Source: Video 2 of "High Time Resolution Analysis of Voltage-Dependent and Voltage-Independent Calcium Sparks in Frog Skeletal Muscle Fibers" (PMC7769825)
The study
The authors image brief local calcium release events (sparks) in intact, enzymatically isolated toe muscle fibers of the frog Rana pipiens. They compare resting fibers in normal Ringer, fibers slightly depolarized with raised potassium, and fibers given 1 mM caffeine, which opens ryanodine receptors.

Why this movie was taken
It is an example of the x-y confocal series used to follow single events over consecutive frames. Fibers were loaded with Fluo-4 AM, which is brighter when calcium rises. The single panel is in false color, probably fluorescence normalized to baseline (F/F0), with blue low and greener or warmer colors higher; no color key is given. Series were taken at 30 or 60 frames per second; the related figure used 60 (17 ms per image), but the rate and treatment of this file are not stated. No clock or scale bar is visible in the frames seen. Full images were 512 pixels for 106 µm; whether this 257 x 50 pixel file keeps that scale is unknown.

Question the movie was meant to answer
Where do local calcium signals appear in the fiber, and how do their position, size and brightness compare from one frame to the next?

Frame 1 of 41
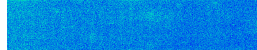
This strip of frog toe muscle fiber holds its calcium in the sarcoplasmic reticulum, a store released through clusters of ryanodine receptors. These clusters face the transverse tubules, which in frog muscle lie at the Z-lines. Normally, voltage sensors (Cav1.1) in the tubule membrane open the receptors they touch. Frog fibers also carry a second isoform, an RyR3 homologue thought to sit beside the junction and to be recruited by calcium itself [PMC2902508]. When a cluster opens briefly, calcium escapes for a few milliseconds and Fluo-4 reports a spark, which fades as calcium diffuses, binds buffers such as parvalbumin and is pumped back by SERCA. The experiment asks where such openings occur and how they change between frames, with depolarization or caffeine as ways to make them more frequent; this fiber's treatment is unstated. Very faint cross-striations, about 2.0 µm apart at the published scale, match one sarcomere, so the fiber runs along the strip and its Z-lines run across it.

At this moment the fiber is close to rest: Fluo-4 is low almost everywhere, with no sharp, bright release site. One diffuse rise, just past the middle of the strip's length, is weak but clearly above the noise. It could be a weak or out-of-focus spark, or the spreading remnant of an earlier one, and a single frame cannot tell these apart. The gradual rise toward one end is too broad for a spark and may reflect uneven baseline or normalization.

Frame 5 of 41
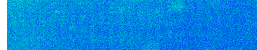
One local calcium rise dies away while another site switches on, so the fiber is releasing calcium at scattered sites rather than as a whole. The faint rise noted at the start was probably a real transient: Fluo-4 there weakens over the next two frames as calcium diffuses, binds buffers and returns to the sarcoplasmic reticulum.

A separate patch near the strip's edge emerges in frame 2, stands out by frames 3 and 4, and is still present, slightly more diffuse, in frame 5. It stays in place, which suggests a fixed ryanodine receptor cluster rather than a wave. Frog sparks usually fade within tens of milliseconds, so a signal lasting several frames (roughly 50 to 130 ms, depending on frame rate) suggests prolonged or repeated opening, perhaps sustained by calcium-activated recruitment. Slow clearance or out-of-focus release could also contribute. A weaker patch at the opposite edge also persists. Without the treatment, the trigger remains unknown.

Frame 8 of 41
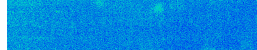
A new release site has switched on beside the one that is shutting down, and it is still feeding calcium into the cytosol. Fluo-4 rises there within one frame, at frame 6, and the patch stays in place while becoming wider and stronger by frame 8. A typical frog spark releases for only several milliseconds, so growth over two frame intervals (about 33 to 67 ms) suggests that some ryanodine receptors stay open, reopen or recruit neighbours faster than diffusion, buffers and SERCA can clear the calcium.

The earlier patch fades to near baseline, and the weak one at the opposite edge also dissipates, so these signals are transient even when prolonged. Calcium from the older site might have helped trigger its neighbour, but no front travels between them, so independent opening is equally plausible. Another site farther along the same edge becomes clear by frame 8, too far away to be an obvious spread of this event. Release therefore remains local and scattered.

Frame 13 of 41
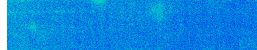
The longer-lived site in the middle of the strip passes from net release to dispersal, while two other clusters release calcium independently. Fluo-4 there peaks around frame 9 and holds nearly steady through frame 11. This near-plateau needs continued or repeated ryanodine receptor opening to offset diffusion, buffering and SERCA uptake. By frames 12 and 13 the peak has dropped and the signal is broader, as expected once channels close and calcium spreads. The spread reaches mainly toward the strip's interior, so a neighbouring cluster may have opened weakly, though uneven diffusion or out-of-focus release could look similar.

The edge site strengthens to about frame 11 and remains raised at frame 13, so it too outlasts a brief spark; the image border cuts it, hiding its true size. A third site switches on within one frame, at frame 12, far from both, and is already slightly more diffuse at frame 13. No wave links them, which favours separate local triggers.

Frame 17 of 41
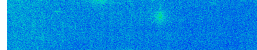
A cluster just inside the fading central site takes over release, which strengthens the earlier suggestion that a neighbour had opened weakly. Fluo-4 there builds from frame 14 into a compact focus that then stays in place and is strongest at frame 17, while the older patch beside it dissipates. Diffusion alone would make the remnant wider and dimmer, so this concentrated growth needs fresh calcium from open ryanodine receptors. The slow rise, over several frames, suggests repeated openings or more channels joining in, though a source drifting into the focal plane could look similar.

The short step between adjacent sites fits calcium from the first activating the second, probably through calcium-sensitive receptors such as RyR3, but chance reopening remains possible. The activity does not spread farther.

The third site fades into background by frame 16, whereas the edge site remains raised throughout, so release duration differs greatly between sites in the same fiber.

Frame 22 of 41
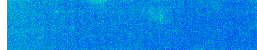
The inner cluster that had taken over release holds through frame 19 and then begins to shut down, while calcium rises weakly one sarcomere away. Fluo-4 is nearly steady there from frame 17 to frame 19, then falls in place to a little over half its peak by frame 22. The plateau means that receptors were still open or reopening for two frame intervals, and the following decline over three intervals (50 to 100 ms) is slow for a brief spark. The receptors therefore probably closed piecemeal, with a dwindling leak partly offsetting diffusion, buffering and SERCA uptake, though out-of-focus calcium could also prolong the fade. Local store depletion or receptor inactivation might be ending release; the frames cannot tell which.

At frame 22 the haze also covers the adjacent Z-line, about 2 µm along the fiber, where the very first frame showed its rise. Fluo-4 was at background there in frame 21, so a weak opening at that neighbour is likely, although spread from the fading cluster may contribute.

The edge site remains raised, now for about 14 frames, so at least one cluster probably keeps releasing. A weak rise at the opposite edge appears around frame 19 and persists, perhaps a site cut off by the border.

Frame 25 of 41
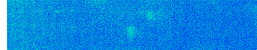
Release moves to a part of the fiber interior that was quiet at frame 22, while the long-lasting edge site begins to shut down. At the new site Fluo-4 appears within one frame, at frame 23, as a compact focus, then lengthens along its Z-line and is strongest at frame 25. Its centre shifts about 0.6 µm along that Z-line, with almost no shift along the fiber. Growth in this one direction needs fresh calcium and suggests that adjacent ryanodine receptor clusters on the same Z-line are joining in.

A second compact focus stands out at frame 25 on the Z-line one sarcomere from the inner cluster now fading. Fluo-4 stayed weakly raised there through frames 23 and 24 and then doubled in one frame, so a small leak or weak opening probably grew into full release. The first frame's rise lay in the same place, which makes this a reopening of that site, after long recovery, rather than of the near-edge site that peaked around frame 9. No calcium bridges the two foci, so they probably opened independently.

The edge site holds through frame 23, drops by about 40% at frame 24 and is still partly raised at frame 25, so even this prolonged release is ending, though not all at once.

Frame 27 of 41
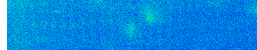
The two interior sites now go separate ways: the central one is still gaining calcium while its companion passes into decline. At the central site Fluo-4 strengthens over both frame intervals (33 to 67 ms in all), so ryanodine receptors there must still be releasing faster than calcium disperses. This supports a real reopening rather than a fluctuation in the leftover haze. The signal lengthens mainly along its own Z-line, from about 1.6 to 2.5 µm, and rises fastest on the side deeper in the fiber. Additional clusters along that Z-line are therefore probably joining in. The cluster that fell silent one sarcomere away shows no matching rise.

The companion holds its strength through frame 26, then becomes dimmer and more diffuse at frame 27. Its centre keeps creeping along the Z-line, about 0.5 µm since frame 25, as if the first receptors close while neighbours on one side are still open. No calcium front joins the two sites, and their opposite courses fit local control of opening and closing.

A weak rise at the strip's far end, at most hinted at in frame 25, becomes clear in frame 26 and grows in frame 27, perhaps another site cut off by the border.

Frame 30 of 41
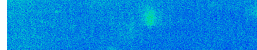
The central site keeps releasing calcium as its companion shuts down, so the fate of a release event here is set cluster by cluster. Fluo-4 at the centre strengthens and widens from frame 27 to about frame 29, then holds through frame 30. That is roughly 83 to 167 ms since the focus stood out at frame 25, so receptors must be reopening or staying open to offset diffusion, buffering and SERCA uptake. The signal now spans about 3.3 µm along its Z-line, twice its length at frame 25, and by frame 30 its brightest part lies deeper in the fiber. Several clusters along one Z-line are probably active together, recruited one after another, although overlapping diffusion could also blur a smaller source.

The companion fades over these frames to a faint haze by frame 30, despite its active neighbour. By frame 28 its centre has shifted about 1.2 µm along its Z-line since it first appeared, so release there also progressed sideways before it stopped.

A small site at the opposite edge, hinted at in frame 27, is clear from frame 28, strongest around frame 29 and still raised at frame 30, so it too outlasts a single frame. The far-end rise is strongest at frame 28 and then holds slightly lower.

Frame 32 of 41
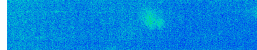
A cluster on the next Z-line now joins the long-running central release, on the side facing away from the fading companion. Fluo-4 there jumps at frame 31 as a small shoulder and becomes a distinct focus by frame 32, with a slightly dimmer gap separating it from the older peak. Diffusion from the centre would give a smooth, weakening skirt, so a separate peak that strengthens needs fresh calcium from newly opened ryanodine receptors. The step along the fiber is one sarcomere, about 2 µm. It returns activity to the Z-line that carried the events of frames 6 to 22, but at a point about 1.4 µm deeper than the inner cluster active then, so this is probably a different cluster.

The central site stays bright through frame 31. At frame 32 the part nearer the edge weakens while the deeper part, level with the new cluster, holds, perhaps the start of closing from one side. Its prolonged calcium load makes calcium-activated recruitment, possibly through the RyR3 homologue, plausible, though coincident opening remains possible. No other neighbour responds clearly, and the companion's haze continues to fade, so no wave forms.

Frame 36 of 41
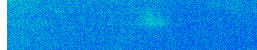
The central group of clusters begins to shut down, slowly and from one side, without recruiting anyone directly beyond it along the fiber. At the older centre the part nearer the edge is already weaker at frame 33, while the deeper part stays bright through frame 33 and then declines from frame 34. By frame 36 the deeper part still keeps about 70% of its peak and the cluster on the next Z-line about 60%. That cluster never grows beyond its strength at frame 32: the dip separating it from the centre fills in as both fade, as expected when channels close and neighbouring calcium clouds diffuse into each other.

The haze keeps its place, so calcium is being diluted, buffered and pumped back rather than travelling. Keeping well over half the signal after three frame intervals (50 to 100 ms) is slow for a brief spark, so some receptors probably still leak, though slow or out-of-focus clearance could look similar. The shared decline could reflect depletion of a common stretch of store or receptor inactivation, but Fluo-4 cannot show store content.

The far-end rise fades after frame 33. A weak, broad rise appears by frame 36 about two sarcomeres farther in, perhaps a neighbouring or out-of-focus site.

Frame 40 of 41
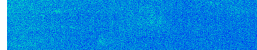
The central group largely shuts down, but a low remnant lingers while a separate site opens elsewhere. Fluo-4 at the centre still keeps over half its peak at frame 37, drops clearly at frame 38, and then changes little through frames 39 and 40, at about a third of its peak. This remnant is patchy but still above noise, and it neither sharpens nor moves. Most receptors are therefore probably closed, with a small leak or slow, out-of-focus clearance keeping pace with diffusion, parvalbumin and SERCA. No strong reopening follows, in contrast to the recovery seen around frame 25, although the wait is still short.

A small focus near one edge, well away from the centre, appears faintly in frame 39 and is distinct at frame 40. No front connects them, which fits an independent opening. The weak patch inward from the far end also persists, slightly lower by frame 40.

A tiny, weak spot nearer the brighter end keeps its place and strength throughout. It is also present in another recording of this same field, so it is more likely a fixed dye-rich structure than release.

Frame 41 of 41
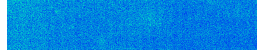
The edge site that opened around frame 39 is still raised at the end, for a third frame, so it already lasts at least two frame intervals (33 to 67 ms). Fluo-4 there is perhaps slightly less concentrated than at frame 40, but the change is no larger than noise. That is longer than the roughly 8 to 17 ms of ordinary frog sparks measured by fast line scans [PMC13297114], so these receptors probably stayed open or reopened, though slow clearance could contribute. The movie stops before its decline can be followed.

The central remnant stays low and patchy without clearly fading further, so a small residual leak or slow, out-of-focus clearance remains possible. The weak patch near the far end is close to background, and the tiny fixed spot nearer the brighter end is unchanged within noise.

The fiber ends near its starting state. Across the movie, release sites opened at Z-lines, lasted for several frames, sometimes stepped along a Z-line or to the next one, and sometimes reactivated, but no wave crossed the strip. Their positions and timing alone cannot reveal whether voltage, caffeine or spontaneous opening triggered them.

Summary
Frog muscle stores calcium in the sarcoplasmic reticulum and releases it through ryanodine receptor clusters, while diffusion, buffers and SERCA return local calcium toward rest. In this fiber, release occurred at scattered places in register with the sarcomeres, and some events shifted along a Z-line as they developed. The movie lasts 0.67 s at 60 frames per second or 1.33 s at 30; times below give both rates.

A central site rose at frame 6 (0.08/0.17 s) and peaked around frame 9. A cluster about 1.7 µm deeper on the same Z-line followed, strongest from frame 17 to 19 (0.27/0.53 s). An edge site stayed active from about frame 8 to 23, then fell in steps. Two interior foci stood out at frame 25 (0.40/0.80 s). One crept about 1.2 µm along its Z-line and faded by frame 30. The other, one sarcomere from the earlier central sites, lengthened along its Z-line and gained a neighbour on the next Z-line at frames 31 and 32 (0.52/1.03 s). That group faded from about frame 34 to a low remnant by frame 38. A last site, clear at frame 40, was still raised at frame 41. No wave crossed the fiber.

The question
The movie answers it partly. Position is clearest: faint striations about 2.0 µm apart show that the fiber runs along the strip and support the published scale, and most site centres measured along the fiber are spaced by whole numbers of sarcomeres (frames 13, 25, 32, 40). Activity recurs most around the centre, on two adjacent Z-lines rather than at one spot. Size can be estimated: the companion at frame 25 is about 1.4 by 2.0 µm, and the central signal grows from about 1.6 to 3.3 µm along its Z-line by frame 30, with a second peak at frame 32. Brightness can be compared only as displayed: the centre is strongest around frames 29 to 32, and only a faint remnant is left by frame 41. Clear events last from about four frames to 15 or more; the last is cut off by the end. Without a color key or confirmed frame rate, amplitudes and release rates are unavailable; without the treatment, voltage-dependent and voltage-independent sparks cannot be distinguished.

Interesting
1. Some sites far outlast a spark: the edge site stays raised for about 15 intervals (250 to 500 ms), whereas line-scanned frog sparks average about 8 to 17 ms [PMC13297114]. This could mean sustained or repeated receptor opening; long-lasting "embers" and "ridges" are thought to be operated directly by voltage sensors [PMC2902508]. I am fairly sure of the duration, not the cause, since out-of-focus calcium may contribute. Fast line scans through such sites, with low-dose tetracaine, would test it.

2. Two adjacent central Z-lines activate repeatedly (one at frames 6 to 22 and again at 31; the other at frame 1 and from frame 25), suggesting a hotspot with excitable receptors or a well-filled store. Recurrence is fairly certain; chance clustering is not excluded. Longer recordings could compare site repetition with random placement, followed by receptor staining.

3. Release can step to neighbours, along a Z-line (frames 12 to 17, 23 to 28) or one sarcomere over (frame 31), yet goes no farther. In another recording of the same field, a focus travels about 6 µm along one Z-line. Calcium may recruit adjacent clusters, perhaps through parajunctional receptors, with buffering or a high threshold limiting spread. Confidence is good for the stepping, low for its cause. Slow versus fast calcium buffers (EGTA, BAPTA), with T-tubule staining, would test this.

